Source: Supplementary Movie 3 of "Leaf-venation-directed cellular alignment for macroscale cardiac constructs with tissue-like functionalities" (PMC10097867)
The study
The authors seed cells in fibrin hydrogel into silicone (PDMS) microchannels patterned after leaf veins, with a primary channel and many branch channels. They compare channels treated with Pluronic F-127 to prevent adhesion ("LVD" tissue) with control channels given oxygen plasma but no anti-adhesion treatment, and test how the tissue forms and functions.

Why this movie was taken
It is the control, primary-channel member of a set of four calcium movies (LVD or control, primary or branch channel). The cells are neonatal Sprague-Dawley rat cardiomyocytes, cultured for 5 days in fibrin in the control channels. Green is Fluo-8 AM, a dye that brightens when intracellular calcium rises. There is a single panel of widefield fluorescence. The methods give camera sampling at 50 Hz; no clock is printed, and the playback speed and total real duration are not stated. No stimulation or drug is mentioned for this movie. Scale bar 400 µm.

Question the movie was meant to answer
Do the cells in the control tissue show calcium changes, and how are any changes arranged in space and time across the field?

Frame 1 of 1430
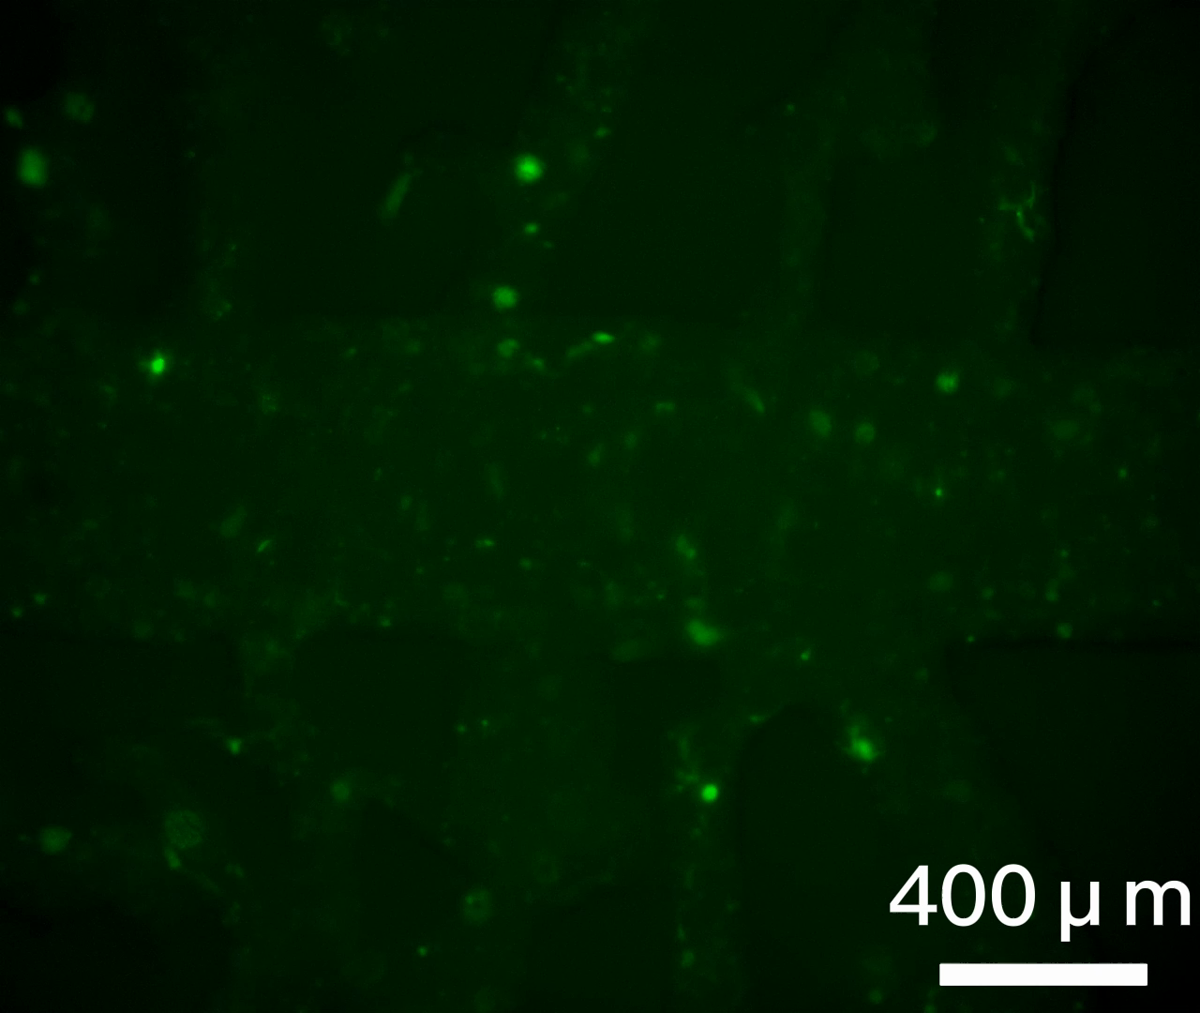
Neonatal rat cardiomyocytes, five days into culture in fibrin, occupy a wide primary channel and the narrower branches opening off both its sides. In such cells each action potential normally opens L-type calcium channels, and the entering calcium triggers release from the sarcoplasmic reticulum through ryanodine receptors. SERCA and the sodium-calcium exchanger then clear it, so Fluo-8 should flash with every beat. Neonatal cells often fire spontaneously, and gap junctions pass the excitation on, so a well-coupled tissue flashes together or as a fast wave. The test here is whether cells on adhesive walls do this as one tissue, in separate groups, or not at all.

At this moment most of the channel is dim, and the cells show no shared calcium rise. Fluo-8 is bright only in scattered, mostly rounded cells and small clusters, with a few elongated cells and one branched cell at the wall of a side channel. No continuous, aligned bundle is evident, although dim cells could be linking them unseen. One frame cannot separate a quiet interval between beats from an inactive tissue. The steadily brightest round cells, if they stay bright, are probably calcium-overloaded or dying, or simply loaded with more dye; only brightness changing over time will report calcium signalling.

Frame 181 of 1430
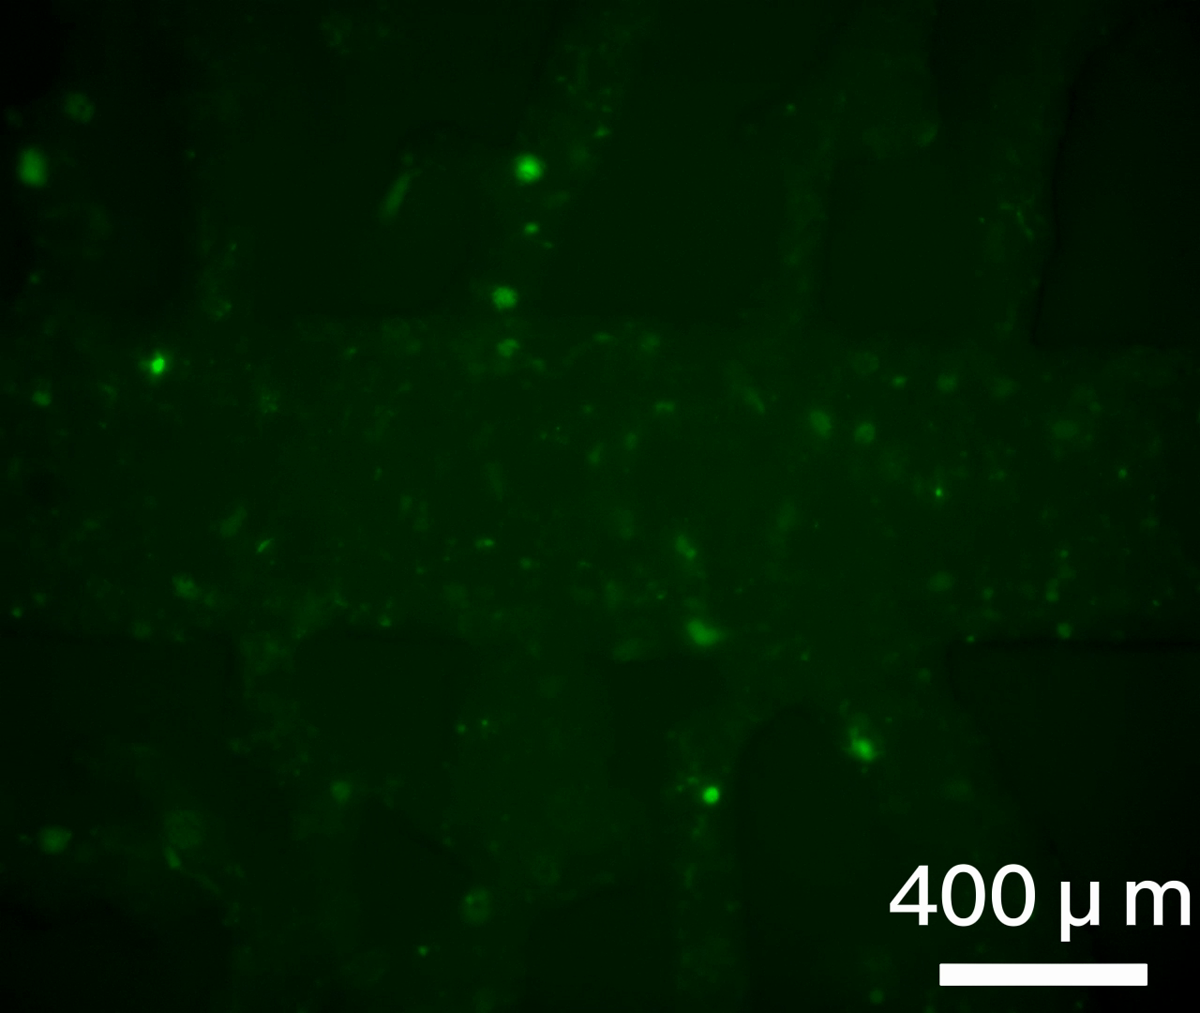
The tissue is active, but cells raise and clear calcium in separate groups or alone rather than as one beat. The branched cell at a side-channel wall loses its Fluo-8 signal by about frame 31, brightens again from 136 and is dim by 181, so it can refill its stores and release calcium repeatedly. At 136, cells in two neighbouring branches on that side rise in the same camera image, over about 1 mm in all, one image after a strand in a branch across the primary channel. The channel between barely changes. So tight a rise favours shared excitation over chance, though no link is visible. A group at one end of the primary channel fires together at 31 and soon recovers.

Each camera image is held for about seven movie frames and its real interval is not stated (20 ms if every 50 Hz sample was kept), so durations are counted in images. A rounded primary-channel cell stays bright through 31 and fades by 91, slower than the groups' transients of three to five images, suggesting sluggish calcium removal or a non-beating wave. Isolated cells are newly bright at 181. The brightest round cells barely change, consistent with overload or heavy dye loading.

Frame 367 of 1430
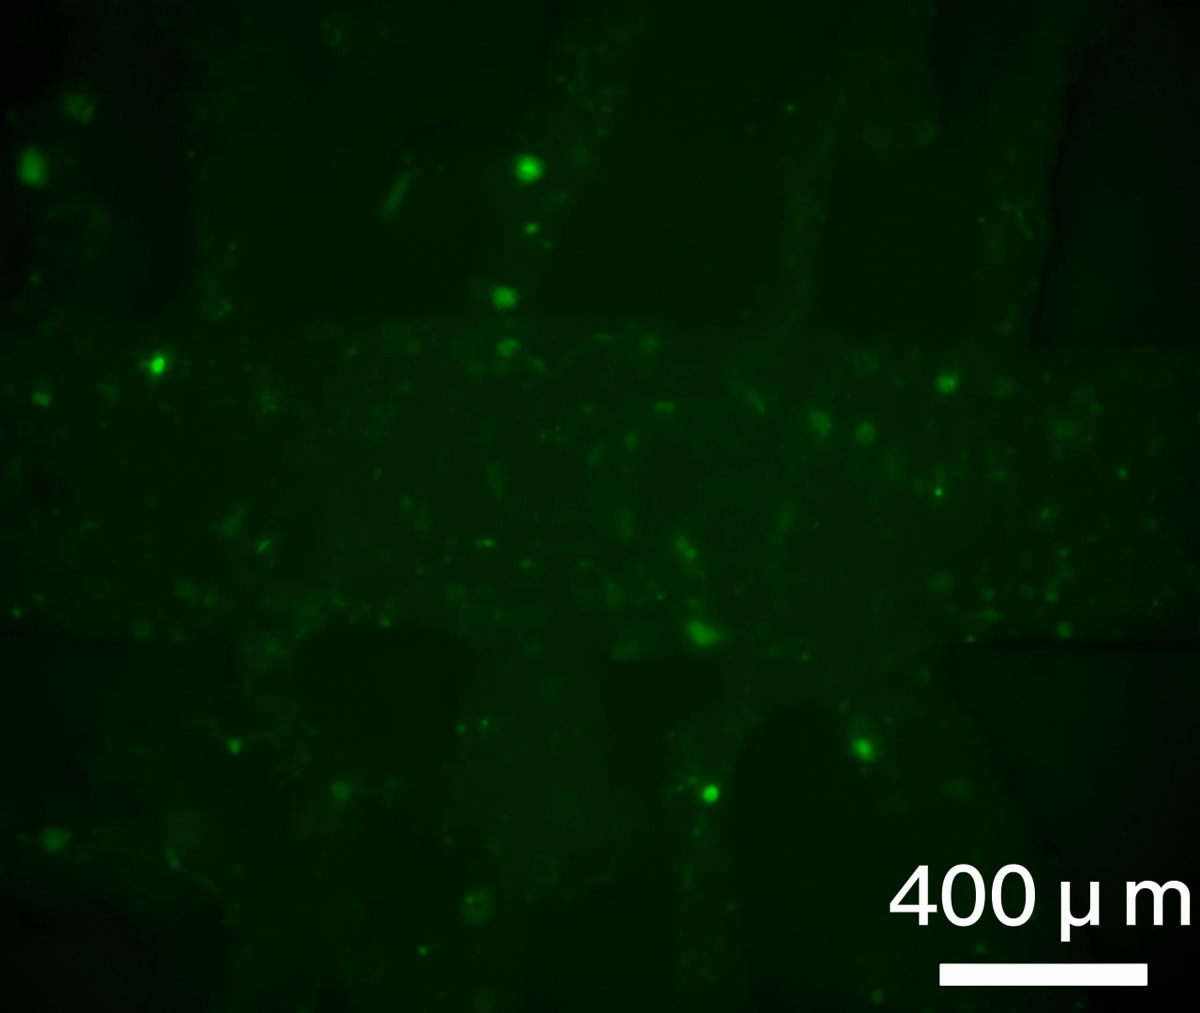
Calcium activity stays local and out of step: separate groups and single cells raise calcium while most of the primary channel holds steady. The branched cell at the side-channel wall fires again from frame 322, peaks near 331 and is dim by 367. The other branches on its side do not brighten with it this time, so any coupling between them at 136 is at best intermittent. At one end of the primary channel, cells spread over nearly 400 µm rise together at 229 and again at 337, within one or two images each time, as they did at 31. That end therefore holds its own spontaneously firing group, probably joined by gap junctions.

Nearer the middle, one cell brightens by 212 and fades by 274. A cell roughly 100 µm away rises from 229, stays high through 336 and has largely recovered by 367, when a rounded cell near the wall brightens. Its plateau lasts about 16 images, against four or five for the branched cell, which suggests slow clearance, a calcium wave or a non-muscle cell such as a fibroblast. The neighbours' lag of about five images, at least 0.1 s, is also far too slow for normal cardiac conduction, so slow messenger spread or coincidence is likelier.

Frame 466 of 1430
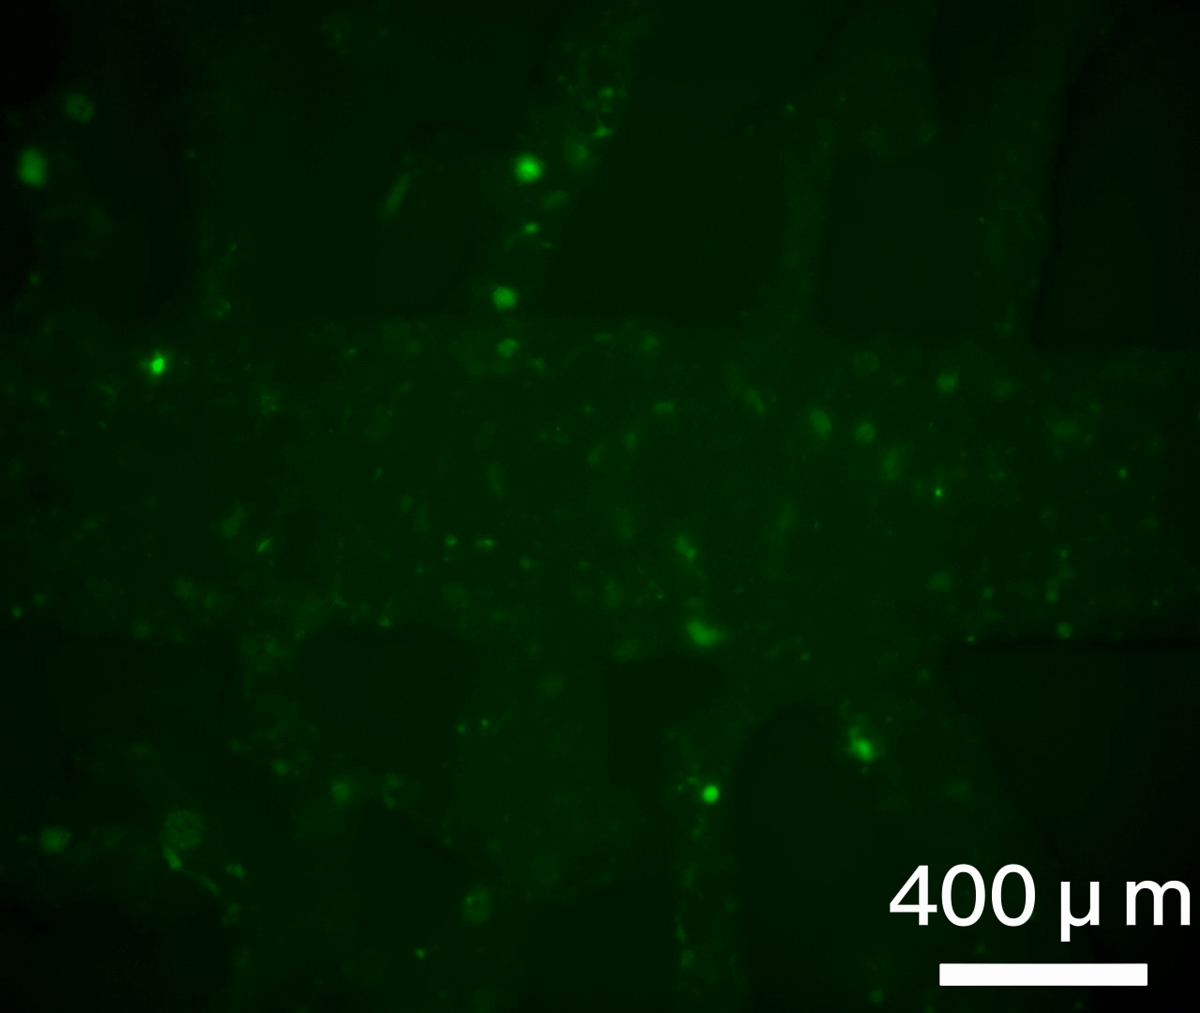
Cells in one side branch now raise calcium together, showing that coupling survives in local pockets. At frame 466, several cells spread along about 300 µm of that branch have brightened within one or two camera images, so shared excitation through gap junctions is more plausible than slow messenger spread. A few cells in a branch across the primary channel also brighten, but the cells between show no matching rise, so coincidence is possible.

In another branch, a strand of elongated cells fires from 445 and is past half recovery by 466, a brief, beat-like transient. Weakly responding cells up to about 0.8 mm away rise in the same image or the next, so this excitable group may extend beyond the strand. A large rounded cell beside it rises more gradually, from about 409 to 449, and stays raised, resembling a slow calcium wave or poor clearance more than a beat. Single cells also act alone: a cell where the primary channel meets a branch peaks around 417 and recovers by 449, and an elongated primary-channel cell brightens at 409–433, then fades. Excitable groups thus exist, but probably without a continuous conducting path joining them.

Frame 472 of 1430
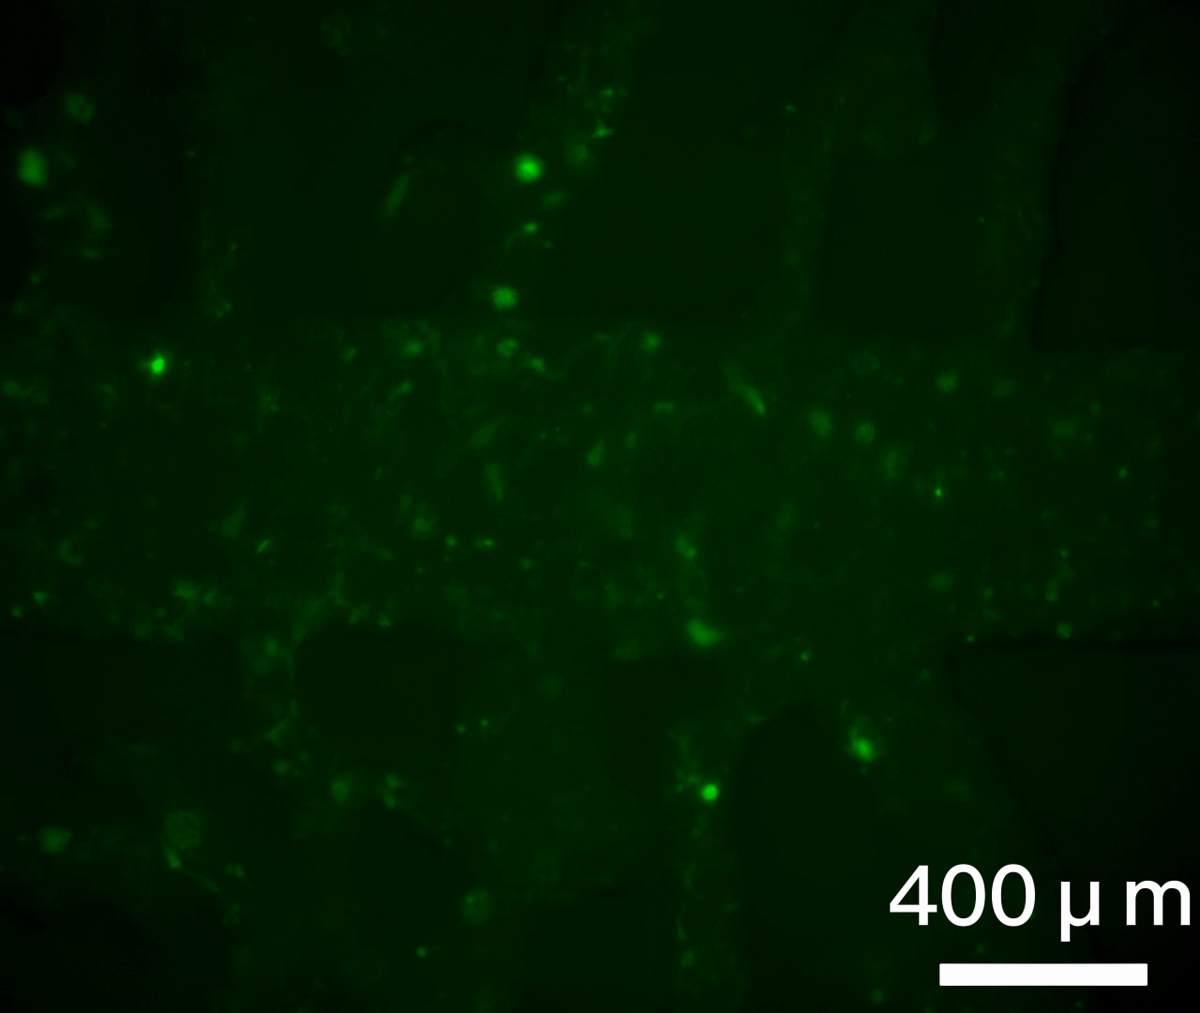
Many cells now raise calcium almost together, in the first multi-cellular event spanning the primary channel. Between frames 466 and 472, one camera image apart, previously dim cells brighten over roughly 1.5 mm of the primary channel and into branches on both sides. That is far too fast for a diffusing messenger, so an action potential passing through gap junctions, followed by sarcoplasmic reticulum release, is the likely cause. Elongated cells and thin branching strands become visible, including a line running from the primary channel into a branch, which probably forms part of the conducting path. My last note's suggestion that no continuous path joins the groups was therefore too strong.

The response is incomplete: the end of the primary channel that fired alone at 229 and 337 barely changes. Those cells are excitable, so they are probably poorly connected to the rest, unless a wave has yet to arrive. The brightest round cells also stay constant, as expected if overloaded or uncoupled. The branch that rose at 466 leads by one image and may be the trigger, but the direction of spread is not resolved.

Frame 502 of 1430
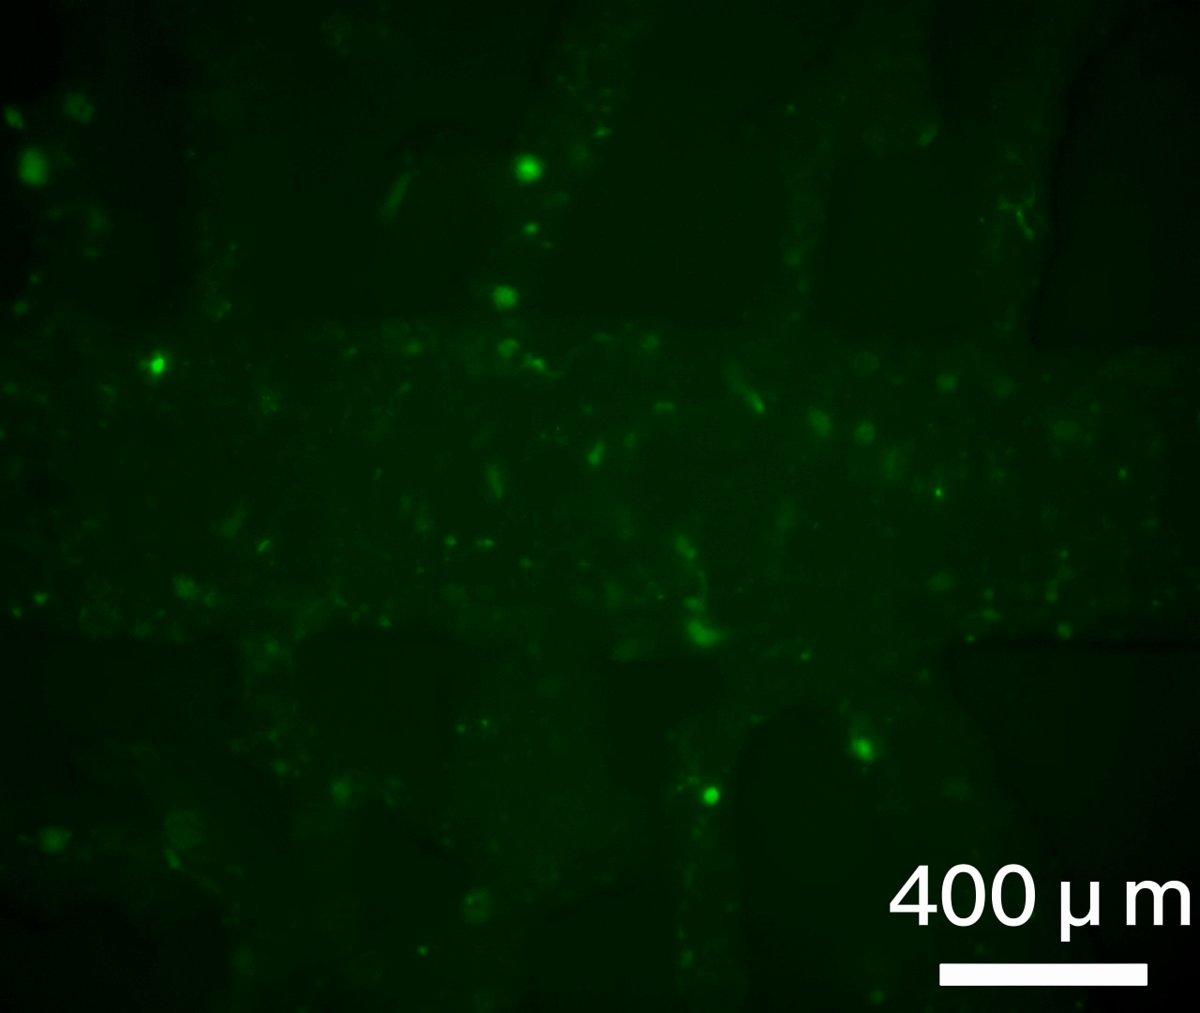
The calcium event reaches further cells as the first group begins to recover, so this looks like a beat with delayed, patchy spread. By frame 481, one or two camera images after the first rise, the branched cell at the side-channel wall, cells in the neighbouring branch and a thin curved strand near the opposite primary-channel wall brighten, all dim or faint at 472. Slow conduction through sparse gap-junction contacts would explain this, as would an independent trigger on that side; the route between the groups is not visible.

Many of the first responders are fading by 487–493 and mostly dim by 502, about four images after the rise. SERCA and the sodium-calcium exchanger probably clear this calcium, giving a transient much briefer than the earlier plateaus. Its three or four images above half height would be only 60–80 ms at 50 Hz. Neonatal rat transients elsewhere take about 280 ms to recover by just 30% at room temperature (PMC5943481), so the images are probably spaced more widely than 20 ms. The branched cell and strand remain raised, consistent with later activation or slower clearance. The far end of the primary channel still does not respond, so recruitment is incomplete.

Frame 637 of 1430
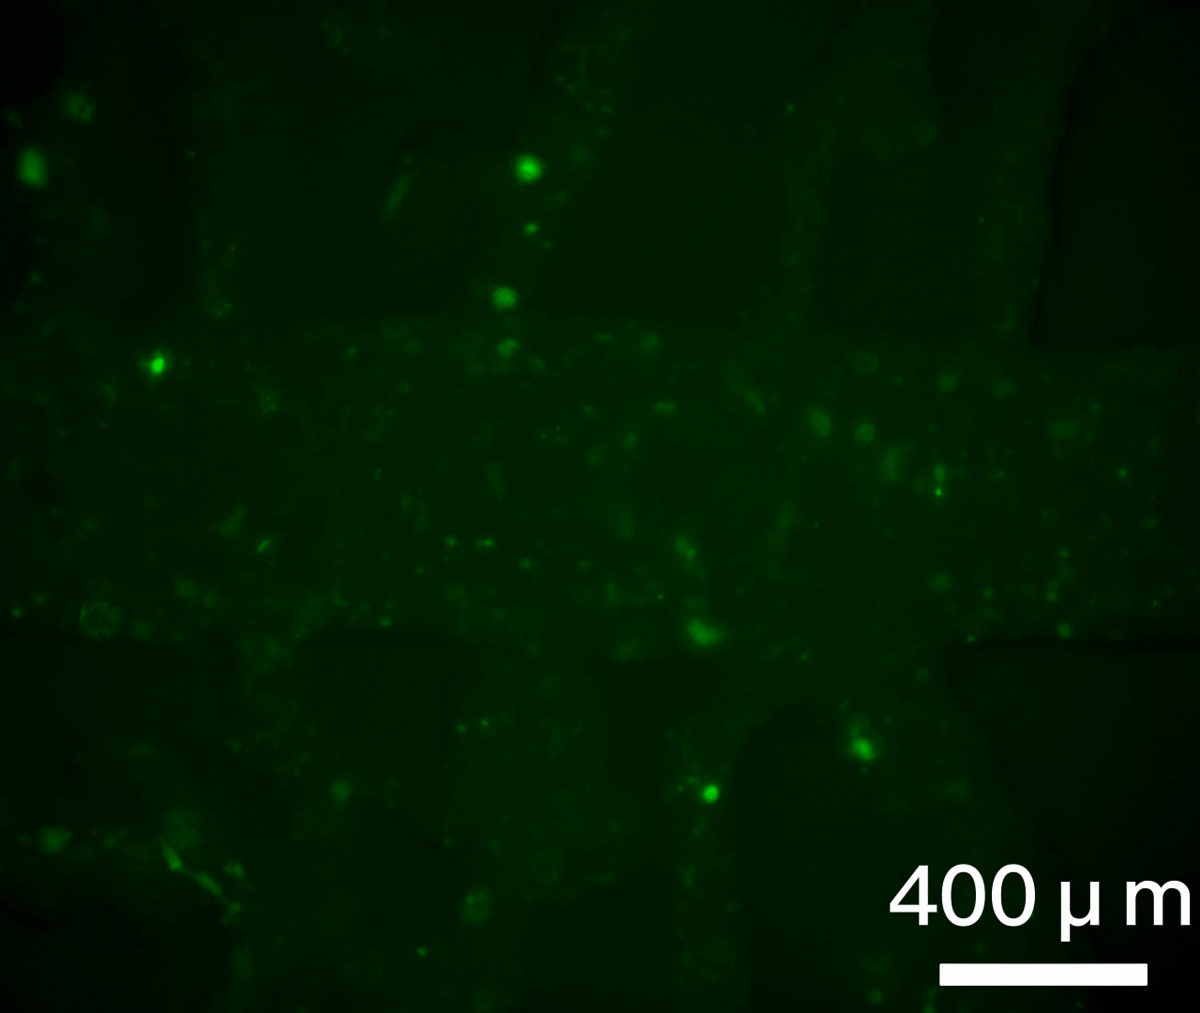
The recruited cells clear their calcium and most of the tissue rests, while separate small groups fire on their own. The branched cell and the thin strand, late to activate, have largely faded by about frame 525, so their lingering signal fits late activation more than a sustained plateau. At 517 the end of the primary channel that ignored the wide event fires as a group. It could be very late recruitment, but it also fired alone at 229 and 337, so its own rhythm, with a poor connection to the rest, is likelier. The primary channel shows no second wide rise through 637.

At 637, elongated cells joined end to end over roughly 200 µm of a branch brighten together, though they were faint in the preceding images; this is the strand that fired at 445. Their alignment and near-simultaneous rise suggest gap-junction coupling within the strand. The primary channel does not follow, perhaps because a small group supplies too little current to excite it, or because spread has yet to come. A lone primary-channel cell brightens by 615 and stays raised, so independent calcium activity persists too.

